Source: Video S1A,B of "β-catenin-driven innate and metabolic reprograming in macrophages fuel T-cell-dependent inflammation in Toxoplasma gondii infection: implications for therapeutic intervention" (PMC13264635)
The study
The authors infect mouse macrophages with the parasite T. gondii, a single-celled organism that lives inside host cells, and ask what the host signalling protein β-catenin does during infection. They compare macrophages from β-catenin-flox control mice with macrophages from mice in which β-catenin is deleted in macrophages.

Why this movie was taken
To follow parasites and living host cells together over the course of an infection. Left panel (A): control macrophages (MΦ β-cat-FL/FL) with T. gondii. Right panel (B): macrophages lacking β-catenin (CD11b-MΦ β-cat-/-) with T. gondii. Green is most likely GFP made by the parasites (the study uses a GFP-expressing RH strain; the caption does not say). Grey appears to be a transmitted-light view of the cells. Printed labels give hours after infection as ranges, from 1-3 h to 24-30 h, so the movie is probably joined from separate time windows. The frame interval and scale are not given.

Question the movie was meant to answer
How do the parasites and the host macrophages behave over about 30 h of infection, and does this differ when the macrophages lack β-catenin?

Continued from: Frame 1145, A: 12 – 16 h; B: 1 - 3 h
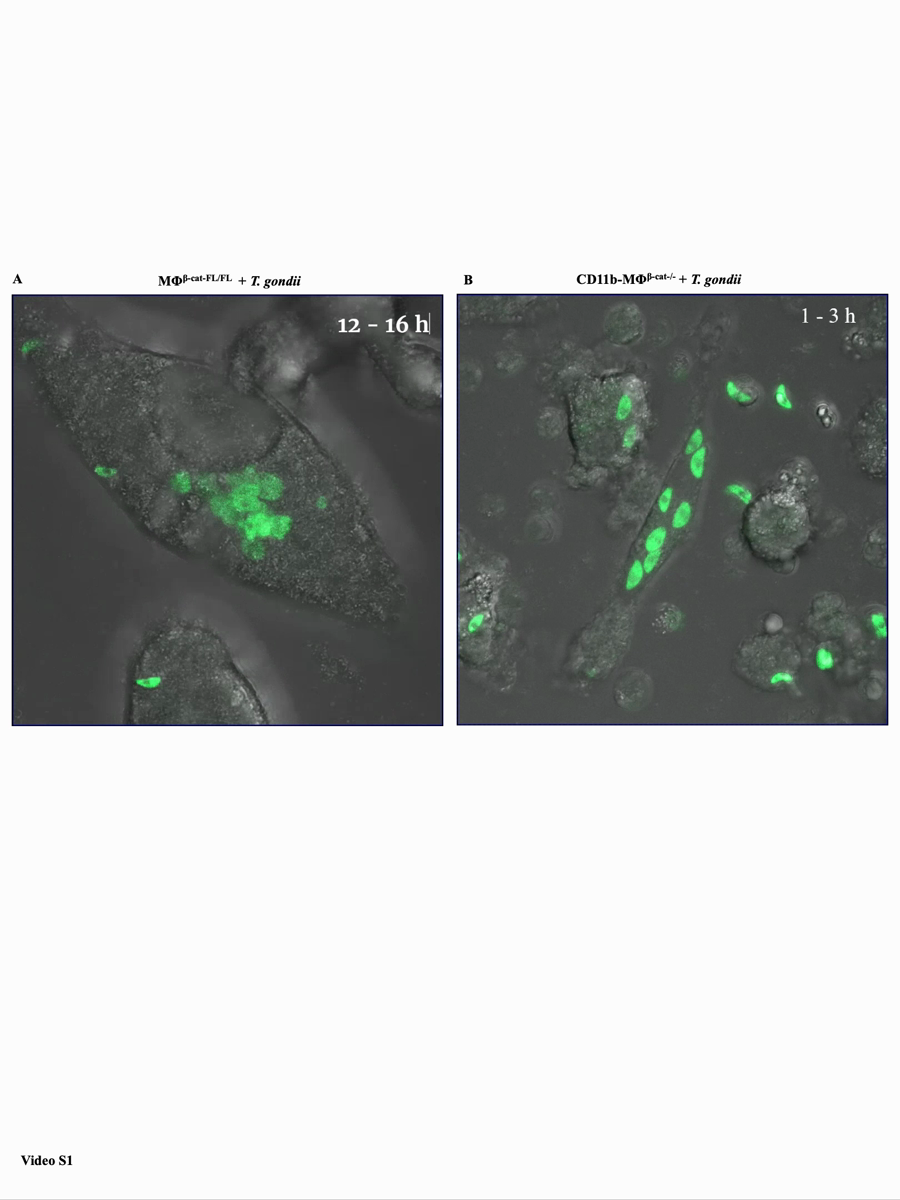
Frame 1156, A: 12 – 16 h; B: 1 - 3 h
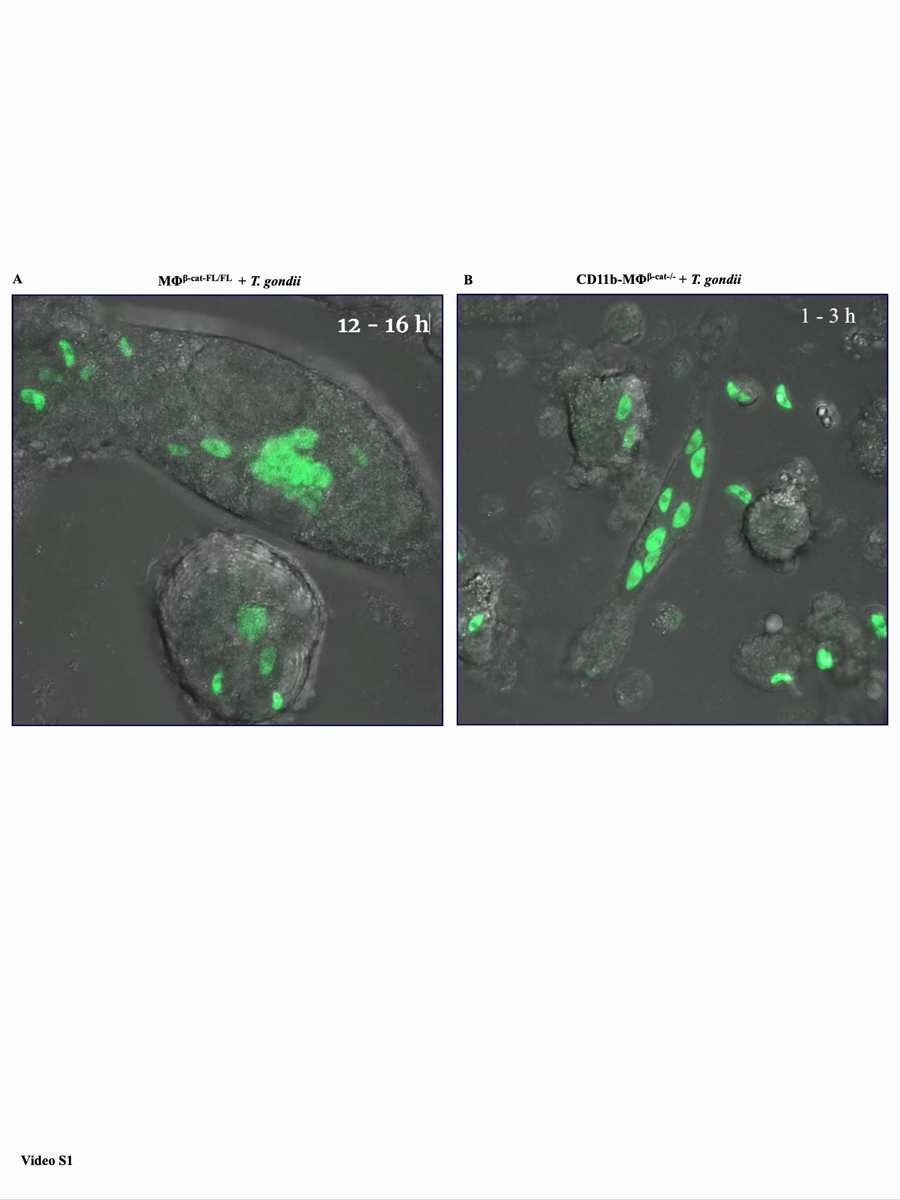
The control macrophages still carry their parasites and neither host has lysed, but the whole scene changes in a single step, so time has probably been skipped and the path between the two states is not seen. The spindle-shaped macrophage is now bent, and its tapered end is replaced by a broad cytoplasmic region holding about half a dozen separate tachyzoites. The host may have spread there, or a second infected macrophage may have moved against it, since no clear boundary is visible. These parasites therefore need not be new progeny or new invaders.

Beside the nucleus, the lobed GFP mass is brighter and more solid but covers a similar area. Because the background brightens in the same step, focus or imaging settings explain this as well as endodyogeny filling the mass would. Separate ovals beside it suggest that not all parasites share one vacuole.

The lower macrophage comes back into view, rounded, with folds at its margin that are probably membrane ruffles. Two bright parasites and two dimmer GFP bodies lie within its outline, so its earlier patch was probably out of view rather than destroyed. The mutant panel remains held.

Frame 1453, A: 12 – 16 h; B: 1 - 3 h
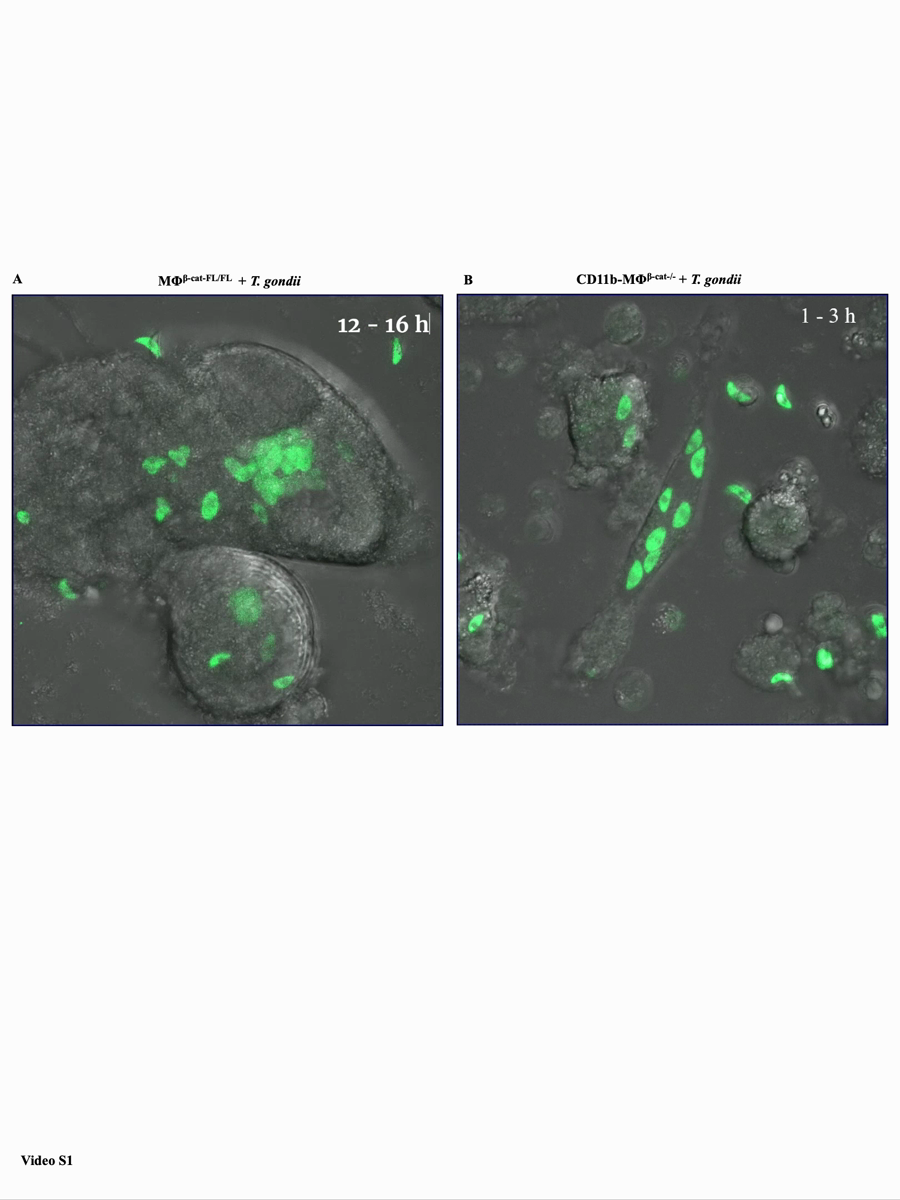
The infected control macrophages are drawing together, and their parasites move with them. The broad granular region beside the spindle-shaped host thickens and advances, bringing its scattered tachyzoites close to the lobed GFP mass. A notch between the two bodies strengthens the case for a second macrophage pressing in, although they still lack a continuous boundary. The spindle cell's free end rounds up, leaving a thin fringe, as expected if cortical actomyosin contracts.

The mass now separates into rounded lobes without covering more area, so it probably contains several parasites or small vacuoles. Looser packing explains this as well as division does.

Bright crescents appear along the outer margins, where tachyzoites may be attached or gliding. The one lying free in the medium comes into view from beyond the field and is not seen to leave any of these hosts, so it was probably already outside; no host bursts. The lower macrophage pushes a blunt end into contact with the larger body, then rounds up again. It keeps its GFP bodies, including the dim round one, so clearance is not evident. The mutant panel remains held.

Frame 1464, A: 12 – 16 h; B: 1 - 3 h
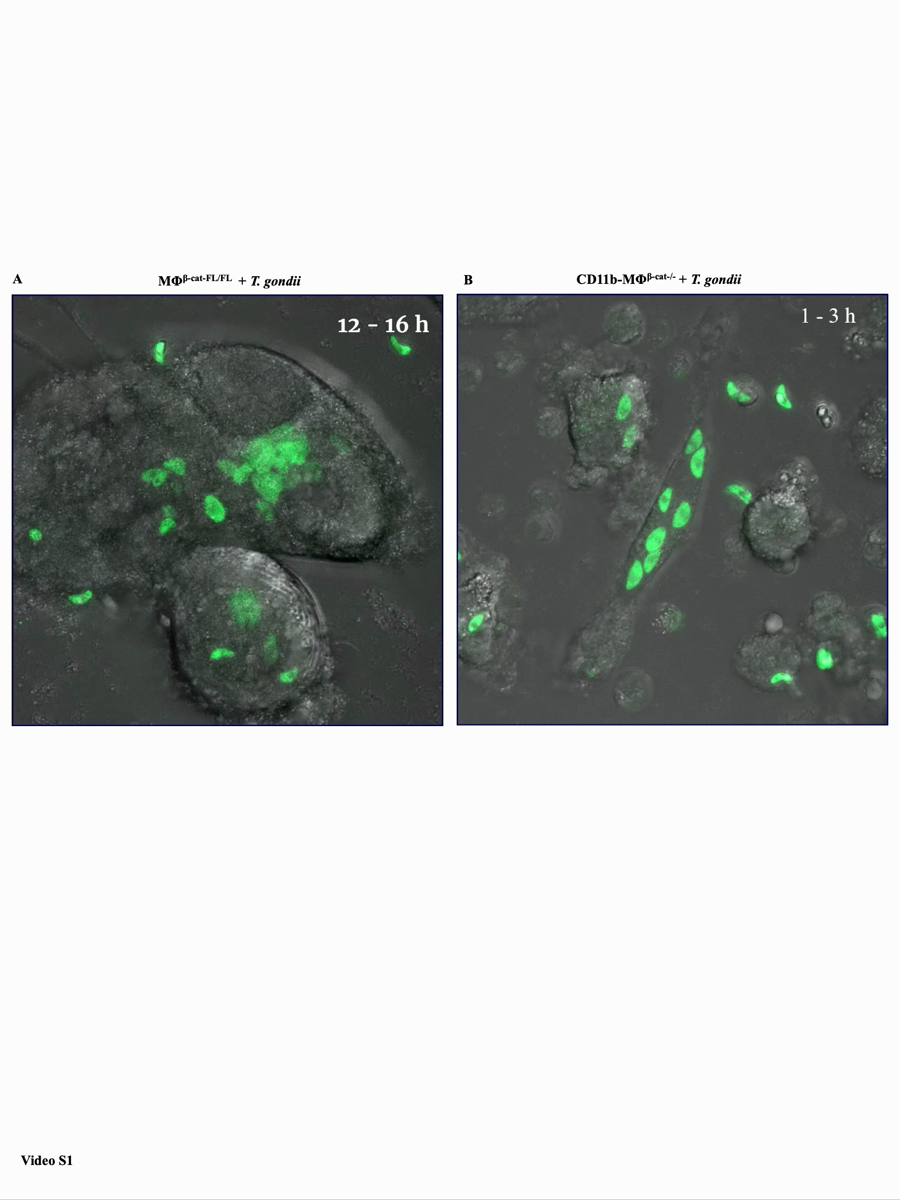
The control macrophages hold their infection essentially unchanged across a single imaging step: every parasite group persists and no host lyses. The whole view darkens in that step, so small differences in contrast are not biological.

In the spindle-shaped host, the GFP mass keeps nearly the same area. Its lobes look slightly less separate, which weakens any reading of them as progress in division; the change in display or a slight focus shift is more likely. A smooth oval, probably the nucleus, stands out beside the mass, supporting vacuoles gathered near the nucleus. The scattered tachyzoites barely shift, as expected for passengers rather than gliders.

By contrast, the crescents at the outer margins and in the medium turn while staying close to where they were. They could be alive and flexing, or loosely attached and tumbling. The lower macrophage retains its two bright and two dim GFP bodies. The mutant panel remains held.

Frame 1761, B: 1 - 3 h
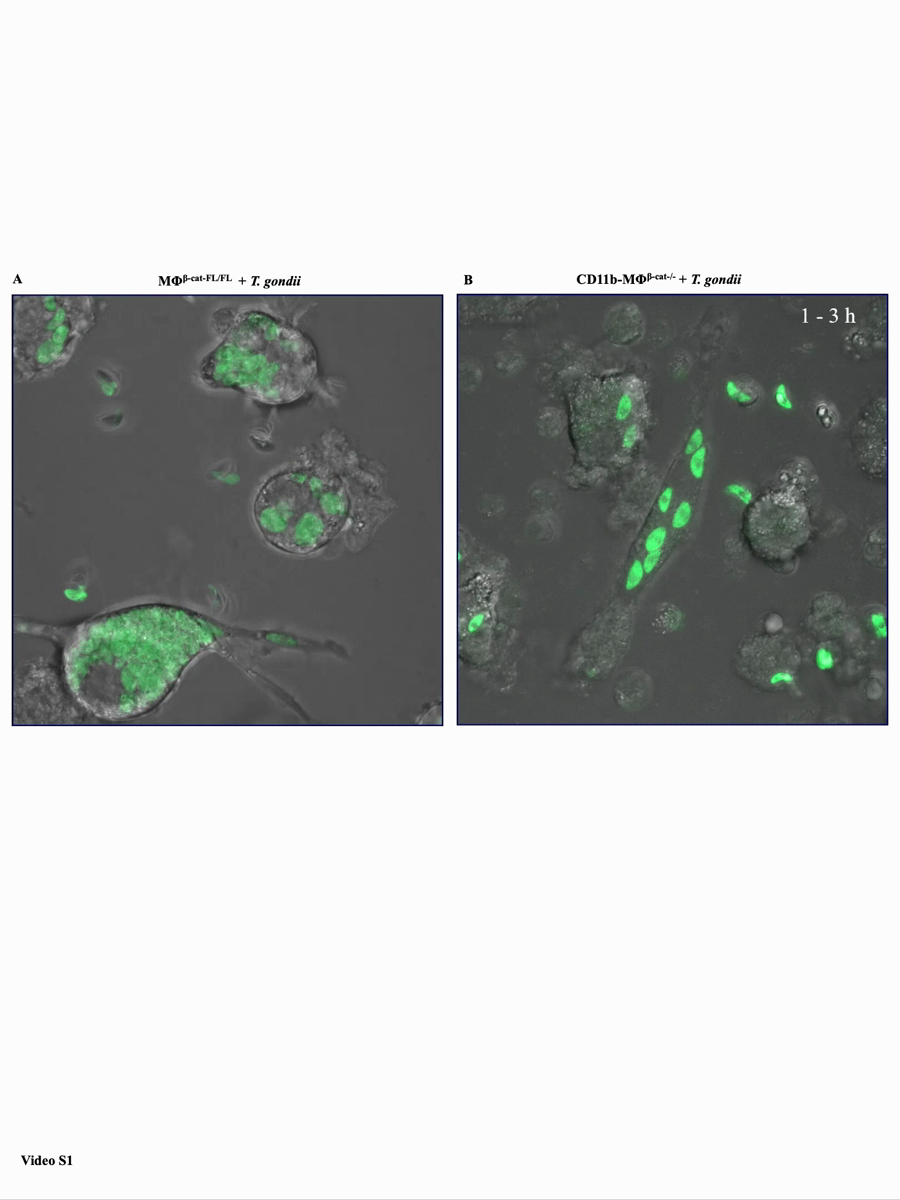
The control infection now shows heavy parasite growth, but in a new, as yet unlabelled field that probably belongs to a later window, so these vacuoles have no traceable past. One macrophage is packed with mottled GFP around a smooth oval, probably its nucleus, consistent with repeated endodyogeny in several or crowded vacuoles. It keeps its outline and long processes, so even this load has not lysed it. A rounded neighbour holds a few discrete clusters, suggesting separate founding invasions. Free parasites lie nearby, some with little GFP; these could be damaged, dead or out of focus. Earlier egress is possible but was not seen.

Before the switch, the 12-16 h hosts kept their parasite groups. A bright tachyzoite appeared beside the lower macrophage, touched its edge, then lay free again, so contact need not lead to invasion. That cell's dim round GFP body faded and returned, supporting focus change rather than killing. The mutant panel remains held.

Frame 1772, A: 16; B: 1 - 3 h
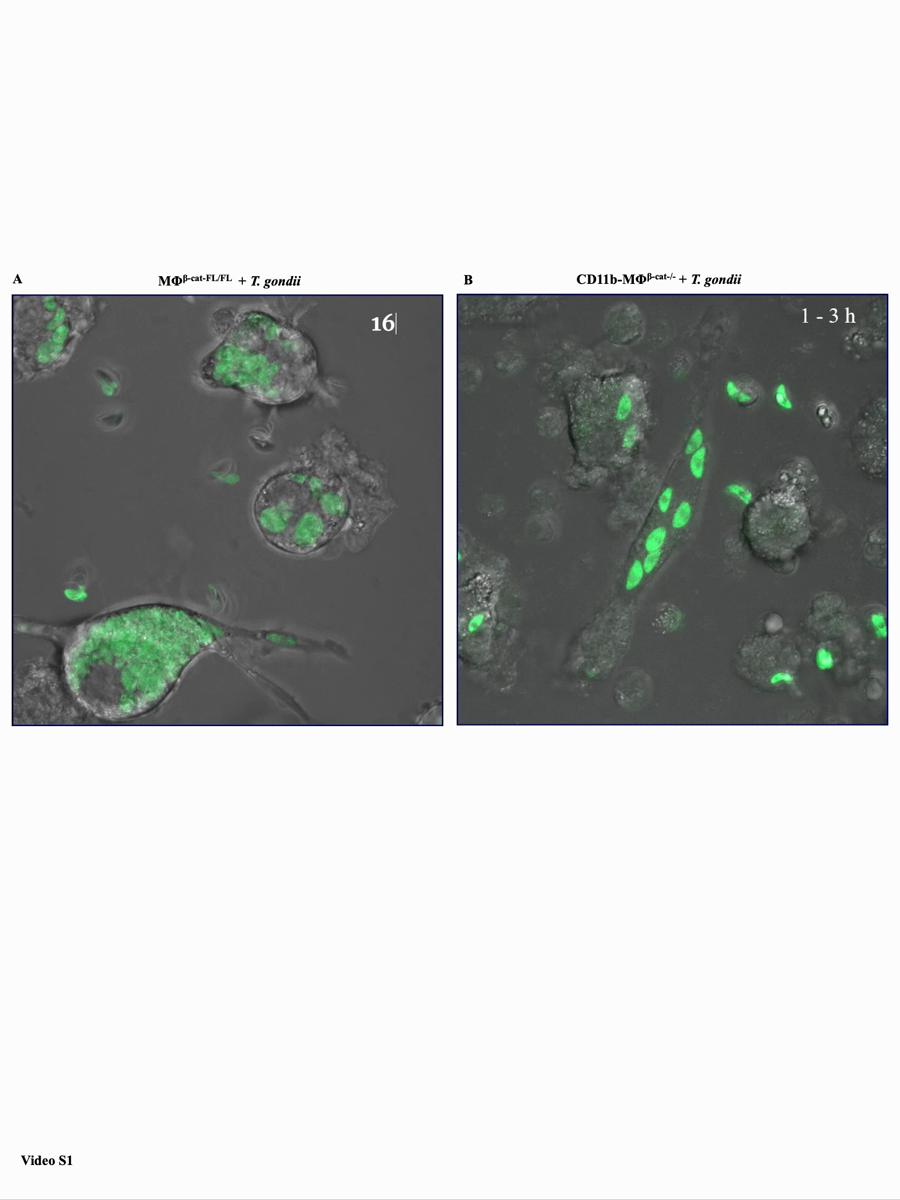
The control macrophages and their parasites do not visibly change here. The view appears held while the label is being written in, so it cannot tell us whether the hosts or tachyzoites are moving.

The label now begins at 16 h, confirming that this field belongs to a later window and giving its growth a timescale. At 6-8 h per cycle, one founder would have gone through only two or three rounds of endodyogeny by 16 h, leaving about four to eight progeny. The mottled GFP filling the large macrophage around its probable nucleus looks like far more than that, so several founders probably contributed, unless the sample was taken well after 16 h. The single GFP-positive oval in that cell's thin process could be a late arrival or a parasite that has not divided, showing that hosts can carry parasites at different stages. The mutant panel remains held at 1-3 h.

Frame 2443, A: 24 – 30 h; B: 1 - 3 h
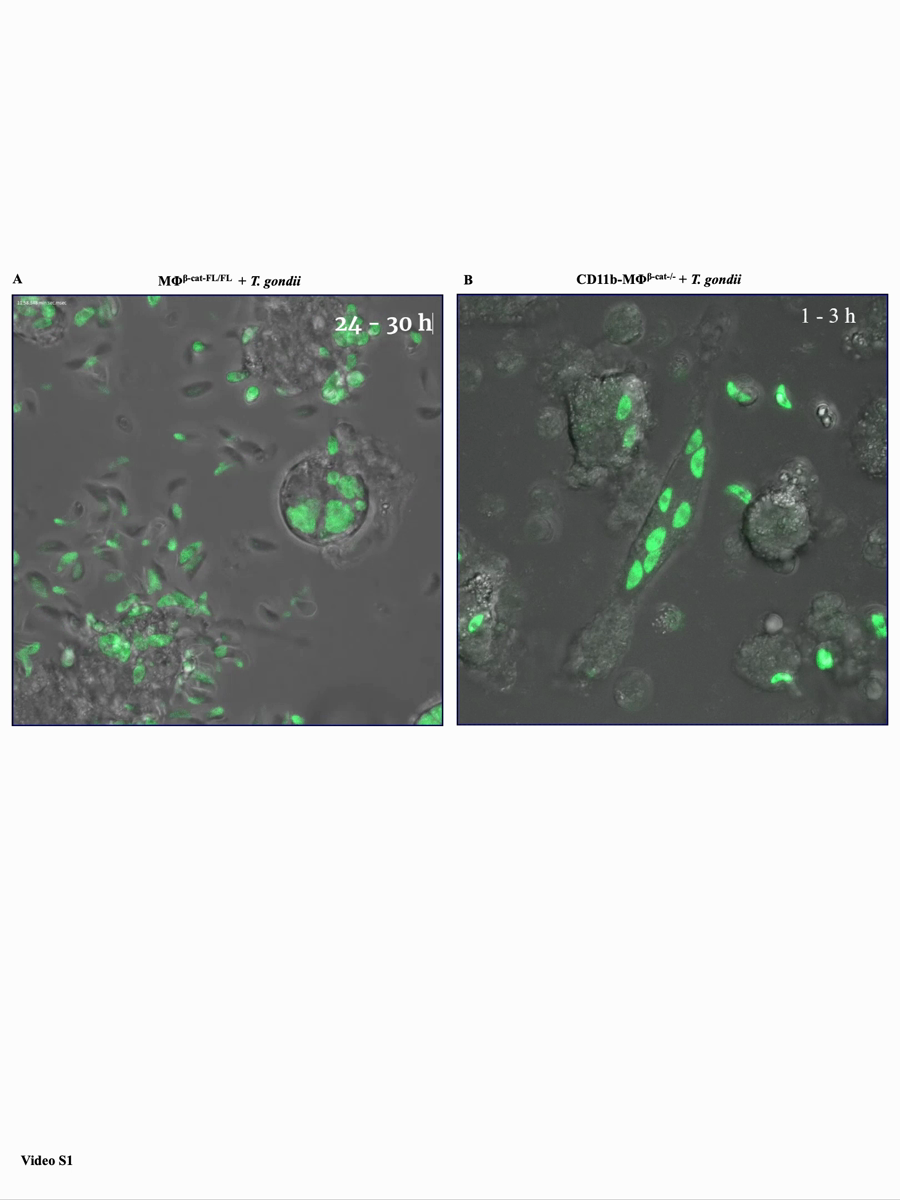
The control infection now completes its lytic cycle: two heavily loaded macrophages break down one after the other and release their tachyzoites. The large elongated host bends, still packed with GFP, and in the next image has become granular remains surrounded by dozens of separate crescents. The upper macrophage fills with GFP around its probable nucleus, consistent with further endodyogeny or with vacuoles turning into focus. It stays intact beside the first release, then collapses the same way; the clock printed in the field places this within about 2 min. Lysis is therefore abrupt, although the rupture itself falls between images.

In other work, calcium signalling triggers egress: tachyzoites secrete a perforin-like protein that permeabilises membranes, then use their motility to break out. That probably happened here, although host death could also have freed them. Released parasites spread outward by gliding, drift or both. A third granular remnant drifts past near the top, so other hosts have lysed too.

The rounded neighbour keeps its discrete clusters, at most slightly fuller, so lysis tracks parasite load here rather than time alone. Parasites touch it, but no entry is evident. The mutant panel remains held.

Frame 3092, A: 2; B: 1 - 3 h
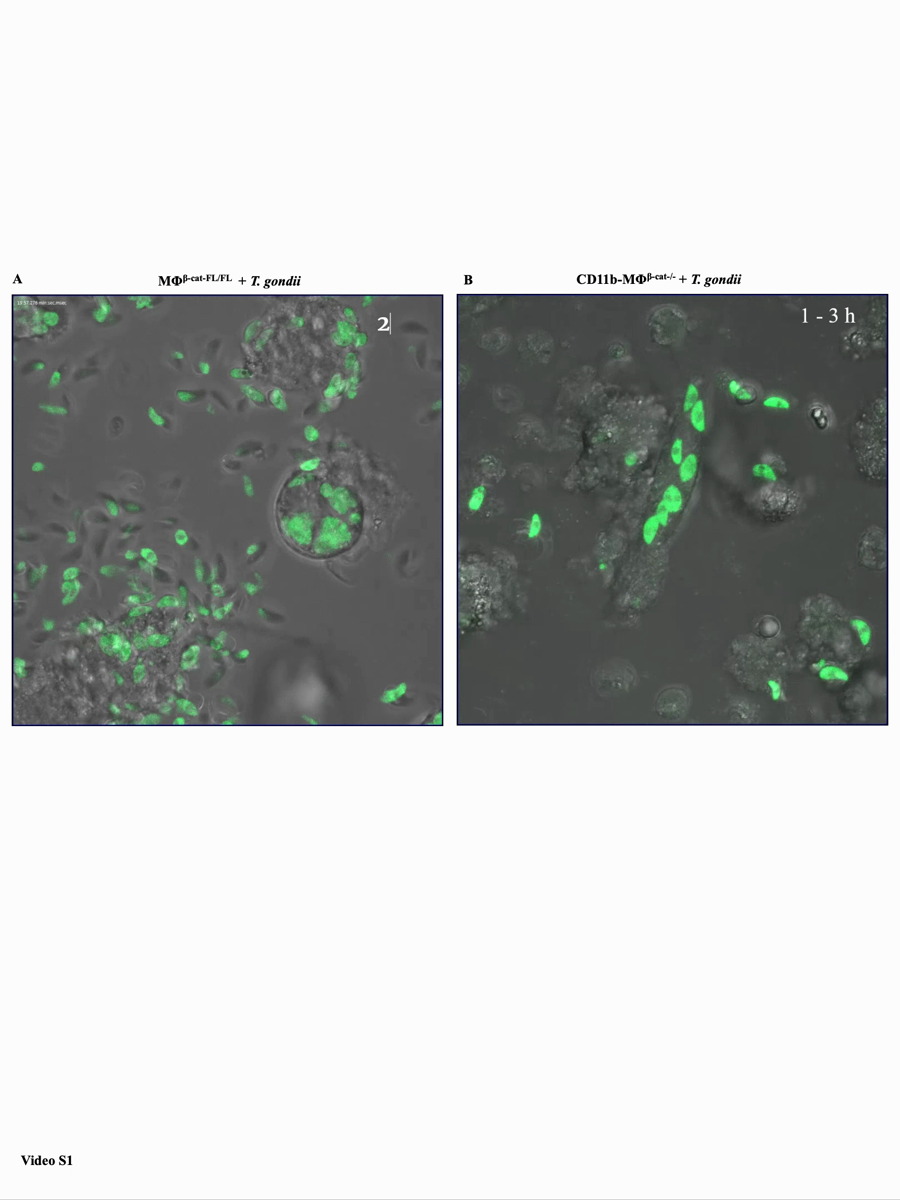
The β-catenin-deficient macrophages are now seen live for the first time, and at 1-3 h they still move and change shape, so losing β-catenin has not immobilised them. The spindle-shaped host pulls in its lower granular end, probably by actomyosin contraction, and its seven tachyzoites shift together in file, as expected of intracellular passengers. Their number does not change, fitting a stage before the first division.

A tachyzoite at the edge of the rounded macrophage leaves it, passes through the gap beside the spindle cell, then circles back until it overlaps the host. Others come into view and turn beside the spindle cell's granular end without evident entry. Gliding explains these paths best, though drift is possible. The rounded host becomes smaller and blurred, perhaps by rounding up or lifting out of focus. The bright GFP oval in the granular macrophage gives way to small, dim bodies; parasite damage or a focus change could explain this.

In the control panel, before the view is held, released tachyzoites gather at the upper rim of the rounded macrophage, and within one 2 min step a crescent lies just inside its outline. This is probably reinvasion of an already loaded host, although entry itself is not resolved.

